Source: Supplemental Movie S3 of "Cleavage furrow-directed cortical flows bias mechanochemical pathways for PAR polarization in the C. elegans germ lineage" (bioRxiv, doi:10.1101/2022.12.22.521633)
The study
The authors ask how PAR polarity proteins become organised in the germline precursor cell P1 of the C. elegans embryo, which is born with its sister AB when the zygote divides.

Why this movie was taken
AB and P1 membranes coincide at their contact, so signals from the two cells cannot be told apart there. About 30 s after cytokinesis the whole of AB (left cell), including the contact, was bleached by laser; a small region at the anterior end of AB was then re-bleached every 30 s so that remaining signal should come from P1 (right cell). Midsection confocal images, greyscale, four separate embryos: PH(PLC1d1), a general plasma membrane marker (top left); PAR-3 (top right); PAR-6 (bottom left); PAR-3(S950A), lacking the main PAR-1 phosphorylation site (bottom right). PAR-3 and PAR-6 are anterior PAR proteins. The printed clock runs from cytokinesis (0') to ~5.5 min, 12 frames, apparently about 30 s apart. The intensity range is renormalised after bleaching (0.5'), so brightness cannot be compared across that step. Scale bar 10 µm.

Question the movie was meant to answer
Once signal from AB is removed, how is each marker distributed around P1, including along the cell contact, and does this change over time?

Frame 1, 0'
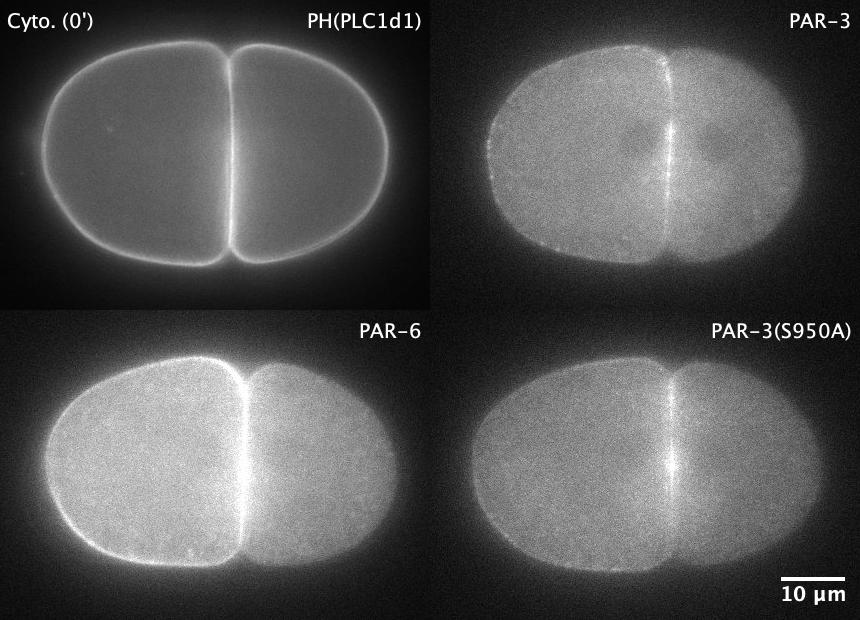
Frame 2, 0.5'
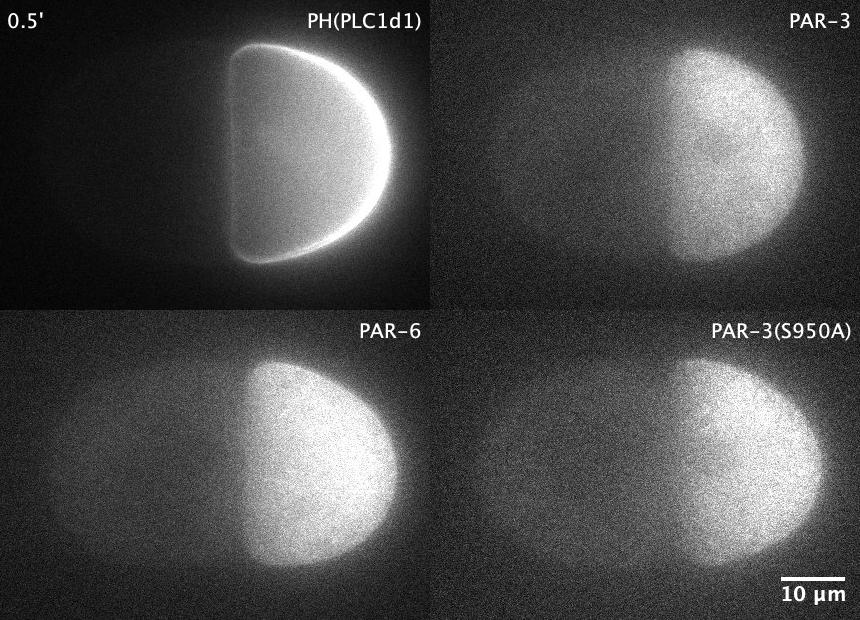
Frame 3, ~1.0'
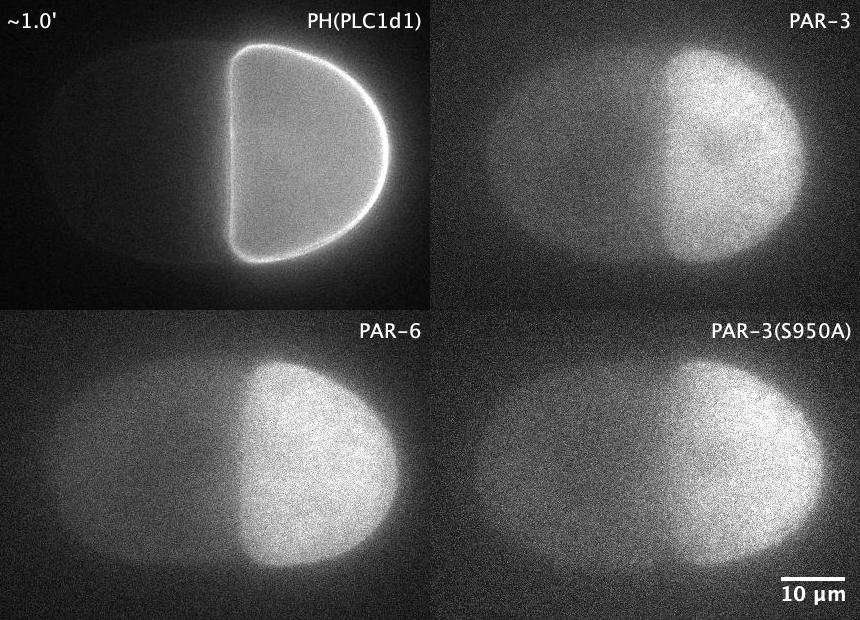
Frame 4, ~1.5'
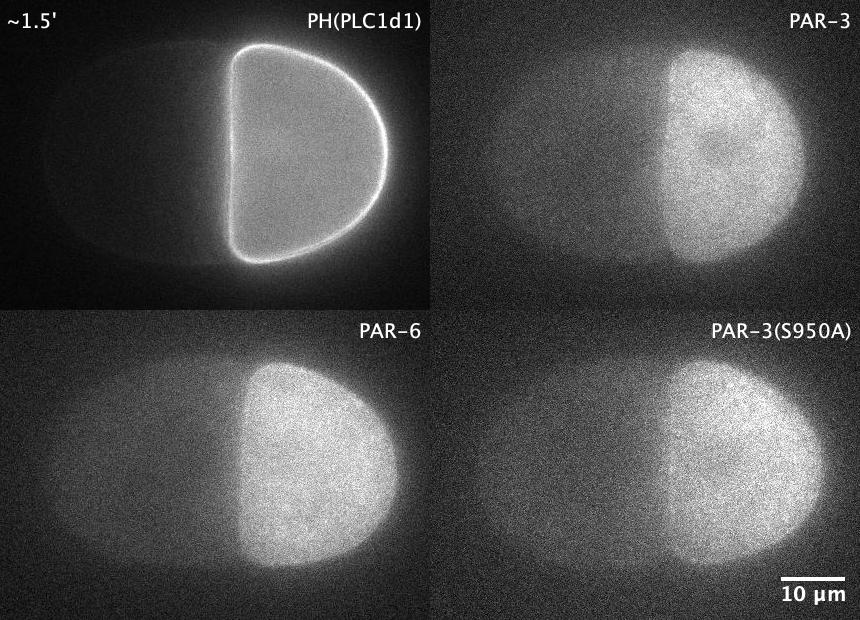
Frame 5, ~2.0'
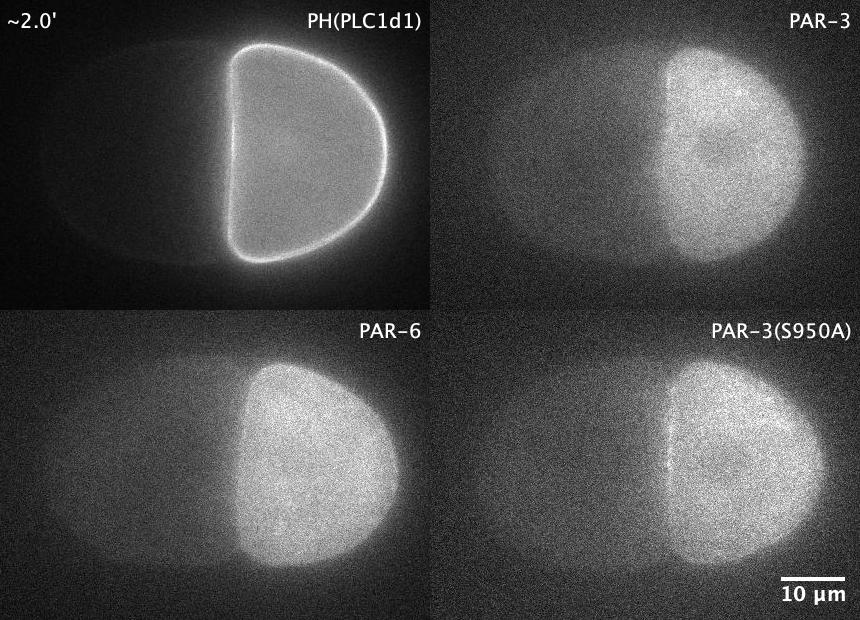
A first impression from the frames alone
The S950A peak reforms at the centre of the contact, where PAR-3 was brightest before the bleach. Frames: S950A is most intense near mid-contact at 0'. After the bleach its line regrows from about 2.0' as a central peak that fades before the contact edges until 5.5', while PH is continuous along the contact with only a mild central rise. Inference: the place where PAR-3 binds appears to be remembered although the visible molecules were bleached. Bleached clusters left there could act as seeds, or the last-closed furrow or midbody site could leave a local cue. If loss of PAR-1 phosphorylation simply allowed binding everywhere, a flatter line or outer-cortex loading would be expected. The 0' peak mixes AB and P1 membranes.

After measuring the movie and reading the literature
Bleached PAR-3 returns mid-contact, as already published
In one worm embryo, PAR-3(S950A) bleached at the boundary between the first two cells comes back mainly in the middle of that boundary; the source paper already plots this bias toward the furrow closure site, and the finer claim that the old peak itself is restored does not hold.

Nothing in these movies can tell apart the three causes on offer: PAR-3 seeding its own return, a midbody cue, or a preference for the contact centre. No movie labels the midbody, views the contact face-on or repeats the bleach, and there is one S950A embryo.

When the zygote divides, AB and P1 press together with PAR-3 between them. The bleach covers AB and the contact, including P1's own membrane there, so returning signal should be P1's. The first reader proposed that PAR-3 remembers its former peak.

Central regrowth is real in 1 of 1 embryo. Central signal falls from 49 grey levels to background, reaches 18 at 1.5' and holds at 52-57 from 3.0'. The same measure still finds the dim PH line at 0.5'. The ends stay weak: edge/centre is 0.22, against 0.82 for PH.

Restoration of the same peak is not supported. Two nearly equal stretches existed before. Afterwards the upper one stays weak (upper/mid 0.93 to 0.36) and the gap fills (0.43 to 0.82). The regrown profile fits a bell centred on the contact (r=0.94); beyond a smooth curve the earlier pattern predicts little (0.14). The lower stretch happens to lie at the contact's middle, and the earlier image mixes both cells. Other panels also disagree: wild-type PAR-3 finishes with a peak where it had been weak, and PAR-6, nearly flat before, acquires one. In the paper's own S950A inset the darkest spot at 3' sits near the old gap, by eye.

The broader point, bias toward the closure site, is already in the source paper with better evidence: profiles aligned to closure in six S950A embryos, and a narrow central peak in Fig S6C. Its cause, furrow-directed flow, rests on cluster tracks, tip enrichment and an engineered PAR-2 cargo. Fig S8 uses a related bleach at another contact but does not test position.

How a bias survives bleaching of P1's contact is less clear. The paper speaks of a persistent pool, seen through recovery. I infer that dark PAR-3 remains and exchanges with cytoplasmic PAR-3, as in zygotes whose PAR-3 asymmetry outlasts rapid oligomer exchange. Regrowth here is slower, so net loading probably contributes. I give this about 55%.

Verdict: a sound but overstated observation, already plotted by the authors. What remains is whether seeding, midbody or geometry sets the place; off-centre closure, a midbody marker and oligomerization-defective S950A would decide.

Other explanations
1. Contact-centre or geometric preference, no memory (about 20%). For: bell fit r=0.94, detrended pre/post correlation 0.14, gap filled. Against: Fig 5D is aligned to closure; PH lacks the steep bell (0.82 versus 0.22).
2. Midbody or closure-site cue independent of residual PAR-3 (about 15%). For: position; mild PH rise near mid-contact. Against: a different engineered cargo, PAR-2(S241A;4mer), is also biased toward closure (Fig 5C,D), which favours transport. No midbody marker.
3. Residual AB fluorescence or incomplete bleach (under 5%). Against: contact is at background at 0.5'; AB interior stays low and slowly falls.
4. Optical or focus effect (under 5%). Against: PH, PAR-3 and PAR-6 lack the same profile, though they are different embryos.
5. Lateral diffusion from the outer P1 membrane (under 5%). Against: at 2.0' centre 32, edges 11-12: not edge-first.

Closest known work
Nearest: the source preprint 10.1101/2022.12.22.521633 (opened): same assay and same result, plotted in Figs 5D and S6C. What is left: only the detail that the fine two-stretch pattern is not restored in one embryo, and the untested mechanism of refilling.
- PMC11383301 (opened, passages): zygote PAR-3 asymmetries are maintained despite rapid subunit exchange, through oligomer avidity and recruitment feedback; 'a lasting memory' without posterior inhibition. Same: PAR-3, weakened PAR-1 control, refilled pattern. Differs: zygote anterior, not the P1 contact.
- PMC10238861 (opened, passages): slow turnover and oligomerization make flow-made asymmetries persist; zygote.
- PMC8516416 (opened, passages): Baz/Par3 clusters at the fly SOP daughter interface; its FRAP is of Notch.
- PMC6776615 (abstract only): aPAR retention at later worm contacts.
- Pittman and Skop 2012: cited by the source for PAR proteins in the furrow; not found, not read.

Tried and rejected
- Incomplete bleach: rejected, contact at background while PH is still detected.
- Drift: the S950A P1 outline shifts only a few px.
- General membrane bell: rejected as sole cause, PH 0.82 versus S950A 0.22.
- Exact positional memory: came out against. Detrended correlations S950A 0.14, PAR-3 -0.13, PAR-6 0.55, PH 0.61; cross-embryo 0.81 exceeds same-embryo 0.59.
- Movie S4 as independent test: not usable, no bleach, pkc-3AS panel saturated, AB and P1 not separated.
- A second S950A embryo (Fig S6B): by eye only, too small to measure.
- The first ridge overlay was drawn 6 px off (plot error); final profiles use a refitted line.

